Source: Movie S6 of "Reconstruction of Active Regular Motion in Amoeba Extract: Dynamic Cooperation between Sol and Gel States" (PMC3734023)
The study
The authors mix two cell-free fractions from Amoeba proteus, a cytosolic extract rich in actin and an actomyosin fraction rich in myosin, both without living cells, and study the movement and mechanical properties of the injected actomyosin fraction.

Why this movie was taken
It is one of four recordings at different flow speeds (this is the second slowest). A silicone chamber with a narrow rectangular channel leading to a triangular space was immersed in cytosolic extract, and actomyosin fraction was injected. The bright spots are 1 µm fluorescent polystyrene microspheres carried in the actomyosin fraction, used as tracers for velocity measurement; actin and myosin themselves are not labelled. Single panel, real-time confocal microscopy, no inhibitor mentioned. 10 frames, played at normal speed; the frame interval is not stated and no clock is printed. Scale bar 50 µm. The channel walls and the direction of flow are not marked in the frames.

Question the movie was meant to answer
How do the beads move, and how does their speed compare at different positions across the channel?

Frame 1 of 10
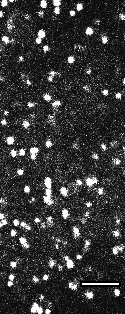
This is amoeba cytoplasm taken apart and partly rebuilt: a myosin-rich actomyosin fraction from Amoeba proteus, injected into a channel bathed in actin-rich cytosolic extract, with no membrane or living cell present. In the intact amoeba, myosin pulling on cross-linked actin filaments contracts the stiffer outer gel, and the resulting pressure is generally thought to drive the fluid inner cytoplasm forward. The experiment asks how the isolated material deforms as it moves. A simple viscous liquid would flow fastest mid-channel and slow toward the walls, whereas a cross-linked network could travel as a nearly solid plug, with shear confined to its edges.

Actin and myosin are unlabelled, so the 1 µm beads report only how the material around them moves. They are spread throughout the field, singly and in small clumps, with no large bead-free region, so the tracer-carrying fraction appears to fill the view and speeds can be sampled across its width. Fainter, diffuse beads probably lie out of focus. Several mid-field signals are elongated along the long axis, which could be motion during the scan or simply touching beads. One frame cannot separate these, so flow direction, speed profile and any network stiffness remain undetermined.

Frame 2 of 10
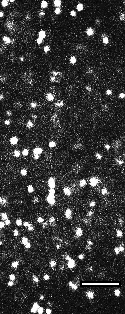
The injected actomyosin fraction is moving along the channel, and its middle travels much faster than its margins. Mid-field beads advance about 4–5 µm along the short axis of the view, while those near both ends of the long axis move only about 0.5–1 µm. The long axis therefore spans the flow, and the slow ends are probably nearest the walls.

Speed falls gradually through the outer regions but is roughly uniform over the central 150 µm or so, where beads keep nearly the same spacing. The shear is thus mostly toward the sides. Wall drag on a viscous fluid could explain this; a weakly cross-linked actin network would blunt the peak further, but one interval is too imprecise to tell. Injection pressure could drive the flow without myosin contraction.

The elongated signals suggested earlier as possible motion smear are more likely touching or adjacent beads: the longest lies across the flow and moves almost intact.

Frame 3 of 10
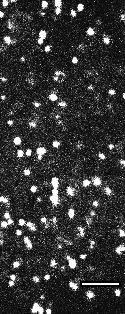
The actomyosin fraction keeps flowing in the same direction at about the same speed, so this looks like steady streaming rather than a brief injection pulse. Mid-channel beads again advance about 4.5–5 µm, while those near both margins move about 0.5–1 µm.

The speed change is steepest in the shoulders. On one side, beads go from about 4 µm to under 2 µm per interval across some 50–70 µm, whereas the central rows of beads and the chain lying across the flow travel almost unchanged. Material in the core is therefore barely sheared. A weak actin network sliding on softer margins would do this, but a viscous profile is also nearly flat at its peak, so a gel-like core remains a guess.

Beads show almost no drift across the channel. The flow is laminar, with no detectable inward contraction of the network; myosin activity is neither shown nor excluded.

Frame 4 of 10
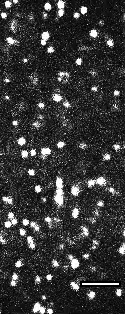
The flow is no longer steady. Beads near the center advance about 6 µm, up from 4.5–5 µm, and those at the lower slow margin about 1.5–2 µm. At the opposite margin, beads that had barely moved now advance about 4–5 µm and mostly drift 1–4 µm toward the middle. That inward drift fades to almost nothing by mid-channel, so the profile loses its symmetry for this interval.

Two things seem to be added together. The core and the slow lower margin both gain about 1 µm, although their speeds differ several-fold. A rise in driving pressure in a viscous fluid should instead speed the core far more than the margin, so this shared part looks more like the whole chamber or its contents shifting. The extra forward and inward step is confined to the upper third. A shift caught partway through the scan, a softer layer giving way near that wall, or a local surge could each cause it. Contraction of the actin network by myosin is a weaker guess, because no matching inward drift appears at the other margin.

The central rows and the crosswise bead chain still travel together, so the core remains weakly sheared.

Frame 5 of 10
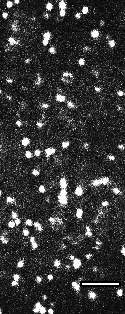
The actomyosin fraction settles back toward two-sided shear, with its core still moving fastest. Beads over the central 150 µm or so advance about 5–6 µm and keep their spacing, and the crosswise chain stays together. Speed falls over roughly 70 µm on each side, to about 1 µm at the lower margin and 2 µm at the upper.

The upper margin thus slows from last interval's 4–5 µm, and its inward drift stops without reversing. The lower side shows no delayed inward or forward jump to match. A rigid shift of stage or chamber would by now have moved every bead equally, so it cannot by itself explain the one-sided part of the disturbance. A brief, local yielding or slip of material beside the upper margin becomes more likely, and leaves that material displaced. Sustained myosin-driven contraction becomes less likely, since the inward movement does not continue; a single short contraction is not excluded. The outermost 65 µm there still moves almost uniformly, perhaps as a cohesive layer slipping near the wall while the disturbance dies away.

A few defocused beads in the upper shoulder seem to outpace sharply focused neighbours, suggesting that speed also varies with depth. The blunt profile fits a weak actin network sheared at its sides, but does not exclude a viscous fluid.

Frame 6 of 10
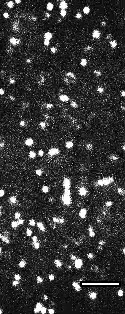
The actomyosin fraction is back in its earlier two-sided flow, a weakly sheared core between slower margins. Mid-channel beads advance about 4.5–5 µm, nearly alike over the central 120 µm, and the crosswise chain travels without tilting. Speed falls over roughly 70–80 µm on each side, to about 1–1.5 µm at the upper margin and 1 µm at the lower, with no clear cross-channel drift.

The upper margin thus returns close to its original speed, and a slight gradient reappears in its outer band. This weakens the earlier idea of a cohesive layer slipping there and favors a passing disturbance, with leftover shift in frame 5.

Some beads at equal distance from the walls differ in step by almost twofold, even in sharp focus, probably because they ride at different depths. That scatter blurs the profile's exact shape. A weak actin network could keep the core together, but a viscous fluid remains possible, and nothing here requires myosin contraction.

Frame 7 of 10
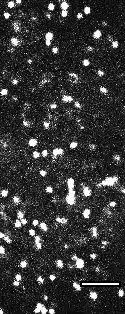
The actomyosin fraction continues its two-sided flow without a new surge. Beads over the central 140 µm or so advance about 5–5.5 µm, compared with roughly 1–2 µm at the upper margin and 0.5–1 µm at the lower, and the crosswise chain still travels without obvious tilt or stretch.

Shear is concentrated between the core and the margins. In the outermost 40–50 µm at the upper side, beads move at nearly the same slow speed, and the gradient also eases toward the lower margin. A simple viscous fluid between walls near both ends of the view should instead shear most steeply at those walls. Slow, more cohesive outer material flanking a faster core is therefore possible, loosely recalling gel around streaming cytoplasm in an intact amoeba. However, the walls are unmarked, and depth still scatters speeds: in the lower shoulder, one bead advances about twice as far as a close neighbour.

The material shows no clear inward contraction, so myosin's role remains untested.

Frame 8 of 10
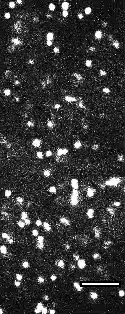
The actomyosin fraction keeps streaming steadily, its core still carried almost as a block between slower margins. Beads over the central 150 µm or so advance about 4.5–5.5 µm. Those in the outer 40–50 µm move roughly 1–1.5 µm at the upper side and 0.5–1.5 µm at the lower, with no consistent drift across the flow.

The flattened slow bands seen last interval recur on both sides, which makes random tracking error a less likely cause. Material there may be stiffer, or simply exchanging little with the faster stream, but the unlabelled actin network cannot be seen directly.

Two pairs of beads in the lower shoulder show the material deforming. A brighter bead has been gaining on a dimmer one ahead of it, from about 16 µm behind at the start to about 5 µm now, so their joint signal turns oblique as they overlap. They lie at nearly the same distance from the margin, so they probably ride at different depths. Nearer the margin, two beads about 8–9 µm apart, once leaning with the inner one behind, now stand straight across the flow because the inner bead has caught up. That is the sense of turn expected from shear, so any network in this shoulder is not holding them rigidly. The crosswise chain in the core keeps its orientation.

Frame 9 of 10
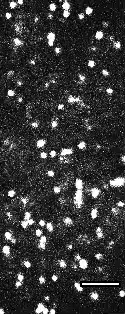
The actomyosin fraction keeps its blunt profile, with a core roughly 140 µm wide moving almost together at about 5–6 µm per interval. The crosswise bead chain shows no clear tilt and its neighbors keep their spacing. Any unlabelled actin network there would be little strained.

The two shear zones are close to mirror images. Beads in the outer 50 µm move only about 1–1.5 µm on either side, speed reaches about 2 µm some 60–70 µm in and about 4 µm some 110 µm in, then approaches the core value over a few tens of micrometers more. Such symmetry argues against an off-center stream. Slow outer bands of similar width fit weak gel lying against both walls, but a fluid sampled at mixed depths could look alike, and the walls are unmarked.

In the lower shoulder, the pair of beads that stood across the flow now leans forward by about 10°, the inner bead having passed the outer. The pair turns faster than the sideways speed gradient alone predicts, so the inner bead probably also rides at a faster depth. Depth scatters speeds elsewhere too: at the upper shoulder, a dim bead advances half as far as a sharp one at equal distance from the margin. Nothing contracts inward.

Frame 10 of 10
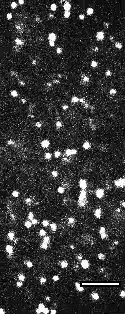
The actomyosin fraction ends the recording still streaming faster through its middle. Beads over the central 130–140 µm advance about 5–6 µm, those in the lower shoulder, about 100–110 µm from mid-channel, still about 4–4.5 µm. The crosswise bead chain leans by only about 2°, no more than in earlier frames, so the core remains nearly unsheared. The pair of beads in the lower shoulder instead leans further forward, to about 20°, so strain keeps building between core and margin.

The slow margins persist: beads in the outer 50 µm move mostly 1–1.5 µm at the upper side and 0.7–1.1 µm at the lower. A dim bead in the upper shoulder still covers about half the distance of a sharp one, supporting a lasting depth difference.

The flow has also quickened. Core beads advance about 1 µm more per interval than in the first two intervals, and lower-shoulder beads gain a similar step, a larger share of their speed, so the fast stream is slightly broader. A rising injection pressure could do this, as could easier yielding at the flanks; the beads cannot separate them. Over the movie, the fraction thus shows a blunt, roughly two-sided profile, about four- to sixfold faster mid-channel in the undisturbed intervals. A weak actin network that yields at its flanks is plausible; myosin-driven contraction is neither shown nor excluded.

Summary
This cell-free system rebuilds part of amoeba cytoplasm: a myosin-rich fraction carries tracer beads through actin-rich extract. In living Amoeba proteus, contraction of cortical actomyosin is thought to raise the pressure that drives locomotion [PMC9986612]; here injection pressure alone could suffice. No clock or frame interval is given, so times are frame numbers. From frames 1 to 3 the fraction streams steadily along the channel, its middle far ahead of both margins. At frame 4 core and lower margin both gain about 1 µm, while the upper side jumps further forward and inward. Frames 5–6 return to slower margins, and frames 6–10 keep a broad, blunt core between shear zones of nearly equal width. Apart from the disturbance, the flow slowly quickens, the core step rising from about 4.5 to 5.5 µm.

Over the nine intervals, most central beads advance about 45–50 µm, upper outer beads about 13–15 µm (including the jump) and lower outer beads about 8–9 µm. Most beads in the outer upper side end about 3–6 µm closer to mid-channel, a good part of it at frame 4, without matching inward movement from below. Network stiffness and myosin activity remain unmeasured.

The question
Largely answered for relative speeds. The beads move in one direction along the channel, fastest across a broad middle region and slowest toward both sides. In the undisturbed intervals central beads advance about 5 µm, against about 1.2 µm at the upper side and 0.8 µm at the lower, a four- to sixfold difference. The crosswise chain stays upright within about 2° through frame 10, so the core is hardly sheared; a bead pair in the lower shoulder turns by about 50°, so strain collects there. A plain parabola misfits the average profile by about 6% of peak speed, and a flat core between slow bands by about 3%. The steep zones are spread over 60–90 µm, so no sharp slipping interface is resolved. Unmarked walls and mixed depths still prevent a firm model.

Two sibling recordings bracket this one. The slower (41 µm/s maximum by its caption) has a more rounded profile, and the faster (155 µm/s) a flatter core with steeper sides. Their bead steps both imply roughly 0.06–0.07 s per frame. If the same interval applies here, the core moves at about 80 µm/s; this is an inference.

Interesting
1. Slow outer bands flank both shear zones, and the profile between them blunts from the slower to the faster sibling. A gel that yields at its flanks would do this, loosely like an amoeba's outer gel around its fluid core; so might a shear-thinning fluid. Confidence is high for the bands, low for gelation. Label actin, mark the walls, and compare a viscosity-matched fluid and actin-depolymerized samples.

2. The frame-4 displacement is one-sided and does not reverse or reach the lower side later. A rigid stage shift should have moved all beads alike, so local yielding or slip near the upper margin is favored for the extra part; the shared 1 µm could still be a chamber shift. Confidence is moderate that it is real, low on cause. Use fixed wall beads, recorded pressure and myosin inhibition.

3. Beads sheared past each other show how the shoulder deforms: one pair turns from leaning back to leaning forward, and one bead catches up with another at the same distance from the margin. Both go beyond what the sideways gradient predicts, so speed probably also varies with depth. By contrast, the core shows no consistent stretch along the flow. Confidence is high for the movements, moderate for depth. Three-dimensional tracking, with and without active myosin, would show whether the core is a coherent gel through its full depth.

